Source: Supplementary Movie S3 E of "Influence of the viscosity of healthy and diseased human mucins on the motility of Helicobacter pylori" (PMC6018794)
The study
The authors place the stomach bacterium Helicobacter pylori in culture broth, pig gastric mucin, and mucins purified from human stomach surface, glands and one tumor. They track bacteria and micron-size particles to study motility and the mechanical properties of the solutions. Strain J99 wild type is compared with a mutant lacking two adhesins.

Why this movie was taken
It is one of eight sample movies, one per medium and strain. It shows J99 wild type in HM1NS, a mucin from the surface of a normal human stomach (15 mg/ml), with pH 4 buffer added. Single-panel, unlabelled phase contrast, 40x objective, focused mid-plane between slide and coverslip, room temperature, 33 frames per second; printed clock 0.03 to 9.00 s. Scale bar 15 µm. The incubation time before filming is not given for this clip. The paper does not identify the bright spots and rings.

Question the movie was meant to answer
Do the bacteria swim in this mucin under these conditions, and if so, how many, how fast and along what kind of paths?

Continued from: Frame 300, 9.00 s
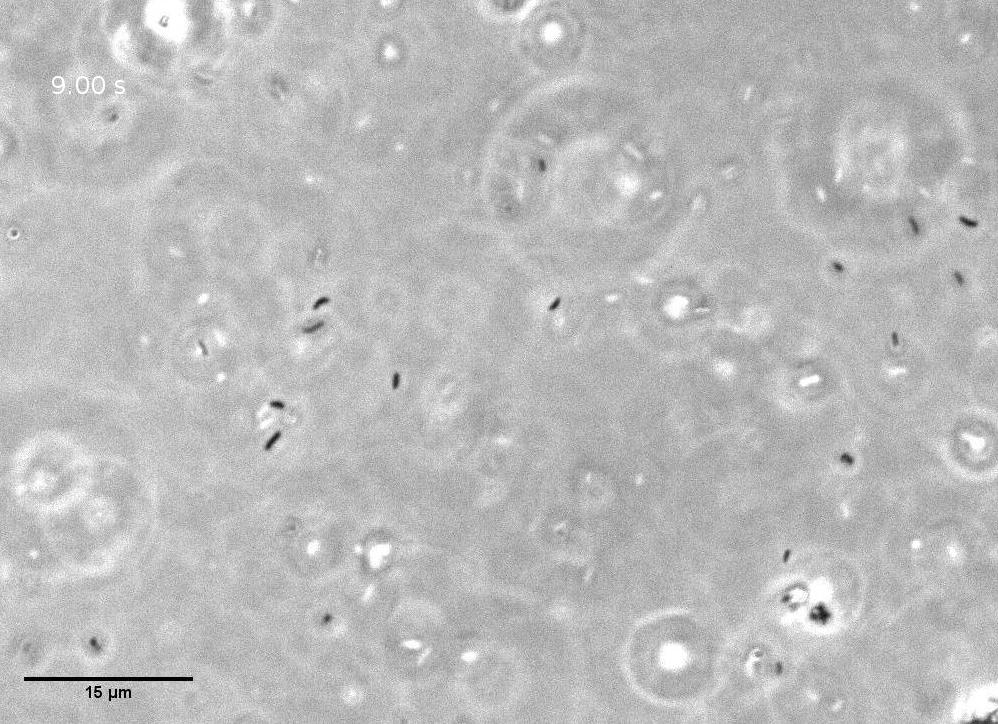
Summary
*H. pylori* swims by rotating a polar flagellar bundle against its surroundings. Whether it travels here depends on motor output, mucin resistance and adhesin binding. Through the 9 s, most bodies I can follow jitter, roll and tip with little net travel, typically about half a micron in a second, as thermal motion would produce in a fluid. Their easy turning argues against rigid trapping or tight side-on attachment.

A small minority travels. A faint cell near the upper left moved roughly 10 µm along a gently bending path at 7 to 8 µm/s (0.03 to about 1.5 s). A compact body beside the slender cell crossed focus along a curved path at 3 to 4 µm/s (0.5 to 1.6 s). A lower-right cell moved steadily at about 2.5 µm/s (3.0 to 4.7 s), then slowed. A cell left of the bent rod passed obliquely through focus, first at about 2 µm/s, then covered over 7 µm at about 6 µm/s (4.35 to 5.61 s). A rod left of the column set off at about 3.9 s (probably), ran at 6 to 8 µm/s until about 6.1 s, stopped, and backed up at 2 to 3 µm/s until 8.88 s. A rod at the right left its neighbour after 5.7 s and moved at 2 to 3 µm/s by the end.

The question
Yes, some bacteria swim in this mucin under these conditions, but most visible cells do not. At least three cells swim well (about 6 to 8 µm/s), and three more probably swim slowly (about 2 to 4 µm/s). Paths are mostly direct or gently curved over 3 to 10 µm, several cross the focal plane obliquely, and one cell reverses. Travel is detectable against bodies that shift only about 0.5 µm per second, and different headings argue against flow. A reliable fraction is not possible, because many cells are defocused and axial swimming could be missed. The clip cannot assign the cause of non-travel to pH, mucin, adhesins or cell condition. In pig gastric mucin, related work estimated only about 12% motile cells at pH 4 and found trapping below that pH (PMC10673263), so a motile minority is not surprising.

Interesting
First, some rods turn freely yet barely leave their place: the isolated bent cell and the column's lowest rod stay within about 1.5 µm for 9 s. A flexible adhesin tether, a loose mucin cage or slow diffusion could do this. In pig mucin near its gel point, stuck cells can still rotate (PMC10673263). Confidence is low to moderate. Compare translational and rotational diffusion over minutes, in wild type and the adhesin mutant.

Second, the rod left of the column retreats at less than half its advancing speed. In other work, *H. pylori* swims about 1.6 times faster when its flagella push the body than when they pull it (PMC7834020). A switch from pushing to pulling would explain the direction of the difference; local mucin structure or a fading motor could enlarge it. Confidence is moderate for the difference, low for the cause, with only one reversal. Label flagella and film many reversals at high speed in mucin and broth.

Third, swimmers pass within a few microns of rods that only pivot. Immotility may therefore reflect individual cells, through motor state, urease activity or tethering, rather than the bulk medium alone. Confidence is moderate, since depth differs. Combine three-dimensional tracking with a pH dye, a viability or membrane-potential stain and added urea.

Fourth, several bodies switch between bright and dark as they travel, so at least some bright spots are bacteria away from focus. Confidence is high for the followed cells, but unknown for the rest. Step the focus through the sample to calibrate contrast against depth before counting motile cells.

